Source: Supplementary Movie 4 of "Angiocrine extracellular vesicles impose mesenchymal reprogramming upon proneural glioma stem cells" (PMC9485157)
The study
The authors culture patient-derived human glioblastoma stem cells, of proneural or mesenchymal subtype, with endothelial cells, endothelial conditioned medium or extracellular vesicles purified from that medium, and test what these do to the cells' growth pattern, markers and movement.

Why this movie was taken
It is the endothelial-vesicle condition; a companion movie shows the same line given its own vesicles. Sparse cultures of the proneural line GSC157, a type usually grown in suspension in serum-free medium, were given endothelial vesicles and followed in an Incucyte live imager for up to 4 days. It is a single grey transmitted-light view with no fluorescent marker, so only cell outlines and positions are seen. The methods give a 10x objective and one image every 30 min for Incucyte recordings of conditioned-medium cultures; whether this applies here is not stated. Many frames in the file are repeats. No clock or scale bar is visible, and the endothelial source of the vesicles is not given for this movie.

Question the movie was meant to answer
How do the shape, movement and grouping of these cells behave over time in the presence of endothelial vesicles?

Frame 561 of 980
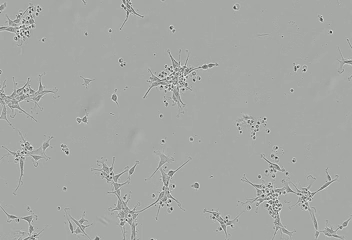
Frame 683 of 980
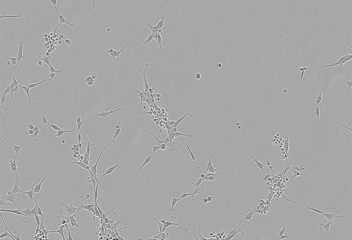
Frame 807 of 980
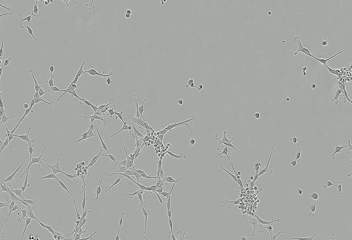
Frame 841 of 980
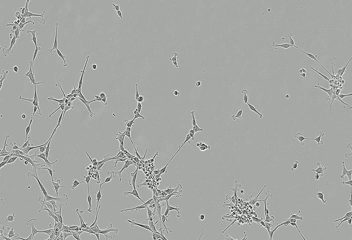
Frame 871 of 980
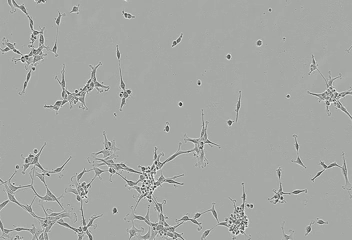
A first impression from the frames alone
A spindle cell tows about a dozen round cells as one packet into a larger mass. Seen: a patch of round cells that had kept its place for hundreds of frames lies beside a newly arrived small clump at 642. By 670 the patch is packed along a spindle with a long process. At 683 and 698 it is part of the lower-right mass, while a pair of round cells is left where the patch was. Inference: a few adherent cells can gather non-spread cells as cohesive cargo, so clusters could be rebuilt by collection as well as by each cell crawling in. This would need cargo-cargo adhesion as well as carrier-cargo adhesion, because the packet moves together. The background does not predict this division of labour.

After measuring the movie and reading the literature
One crawling tumour cell hauls round neighbours along
In one event in one dish of brain-tumour cells, a long crawling cell touched a patch of about a dozen round, stationary cells and hauled them about as one packet until they ended up in a bigger clump; whether the round cells were alive is unknown, and the last step coincided with a disturbance of the image and of loose cells.

What cannot be answered comes first: no viability dye, adhesion block or replicate field exists, so whether the cargo lived, what held it and whether endothelial vesicles matter are untested. The claim rests on one tow of one packet in one movie.

That event is real. When a large mass shrank back at about frames 251-279 it left round cells on the plate, which did not spread and only became more tightly grouped. A crawling cell with about five round cells of its own put a thin process onto the patch at 647-653. In the next image the patch, about a dozen cells, had shifted 19 px to lie against it, with radius of gyration going from 5.4 to 6.3 px. A pair of round cells 15 px away stayed put, as did the few isolated round cells elsewhere (n=4-6 per interval), so flow or stage drift does not explain the pick-up.

The carrier first took the packet about 31 px upward, away from the mass, and then reversed. The packet followed, keeping a radius of gyration of 6-8.5 px. Round cells therefore probably stick to one another and to the carrier (inference; single cells were not tracked).

Delivery is less clean. At 687 the packet was still separate; at 691 it is seen in the mass, and the carrier kept about five round cells. In that interval the field shifts and loose cells jump further than it does (n=3, and the pair). A disturbance may have completed the hand-over. The control well gives conflicting estimates, and spot counts in the crowded mass do not confirm arrival. Processes of the mass also met the carrier, so part of the downward leg may be shared pulling.

A second packet of about nine round cells is held by spread cells and merges at 579-617, without a single clear carrier. Static round spots were lost in 33 of 148 cases near active cell material against 71 of 2411 far from it; with own vesicles, 116 of 1810 against 42 of 1857. Missed detection near neighbours may inflate the near values. Left-behind round cells also gather round small clusters with own vesicles, but no single-cell tow was seen there.

The paper's text passages, Figs 2 and 4 and the movie descriptions do not mention hauling; Supplementary Figs 8 and 9 were unavailable. Astrocytes dragging corpses and facilitator and probe tumour cells pulling aggregates together are close precedents. What is left as new is one free-crawling glioma cell carrying an outside packet. If the cargo is dead this is debris sweeping; if alive, it is collection. A viability dye and undisturbed plates would decide.

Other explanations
1) Flow or plate jolt: against it for 653-687, bystanders hold still while the packet moves and reverses. For it at 687-691, loose cells jump. About 7% for the whole event, about 50% as a contributor to the last step. The control well is ambiguous there: one estimate gives a stage shift of (2,3) px, another a median near zero with wide scatter (n=12).
2) Round cells crawl in by themselves: against it, long immobility, then a joint move right after contact. About 5%; single cells were not tracked.
3) Collection of corpses or debris rather than cluster building by living cells: same mechanics; not separable without a viability dye. About 60%.
4) Specific to endothelial vesicles: against it, related gathering and weaker proximity dependence with own vesicles; for it, the only single-spindle tow is in the endothelial-vesicle movie. One movie each, so not testable; about 15%.
5) Shared pulling by processes from the mass: the carrier's lower process reached near the mass from about 665 and met its processes by 683-687. About 35% as a contribution to the downward leg.

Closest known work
Nearest: PMC3312890 (opened, keyword passages): cultured astrocytes adhere to dead cells with their processes and drag them toward the cell body. Same: process contact, then pulling and grouping of passive round cells. Differs: those astrocytes do not migrate, and they engulf what they gather.
PMC4366230 (opened, keyword passages): 'facilitator' and 'probe' tumour cells, also in a line listed as glioblastoma-derived (U87), contract and pull a small aggregate toward a larger one. Same: extended cells move a group into a bigger group. Differs: 3D gel, bridges anchored to aggregates.
PMC6590889 (abstract; word search of the text gave no match): fibroblasts speed tumour-cell aggregation by direct contact.
PMC5338862 (abstract only): melanoma coalescence, repressed by anti-CD44.
Left as new: one example of a migrating glioma stem-like cell carrying an outside packet of round cells in changing directions before it joins another clump. Six searches found no report of this, which is a limited search.

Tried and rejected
Fixed-threshold spot detection missed cells in pale frames; replaced by a contrast-normalised one, which still undercounts (6 at 681). Whole-field phase correlation was misled by moving cells. Template matching was weak for the rotating pair at 691. Cell size as a death marker was inconclusive. My earlier use of the control well as evidence for a plate jolt at 691 is withdrawn, because checks disagree. The mass-area count is dropped as proof of arrival. The 3.0 px patch step at 651, before the pick-up, goes with a field-shift estimate of (2,3) px. No conversion to hours or micrometres, since interval and scale are not given.

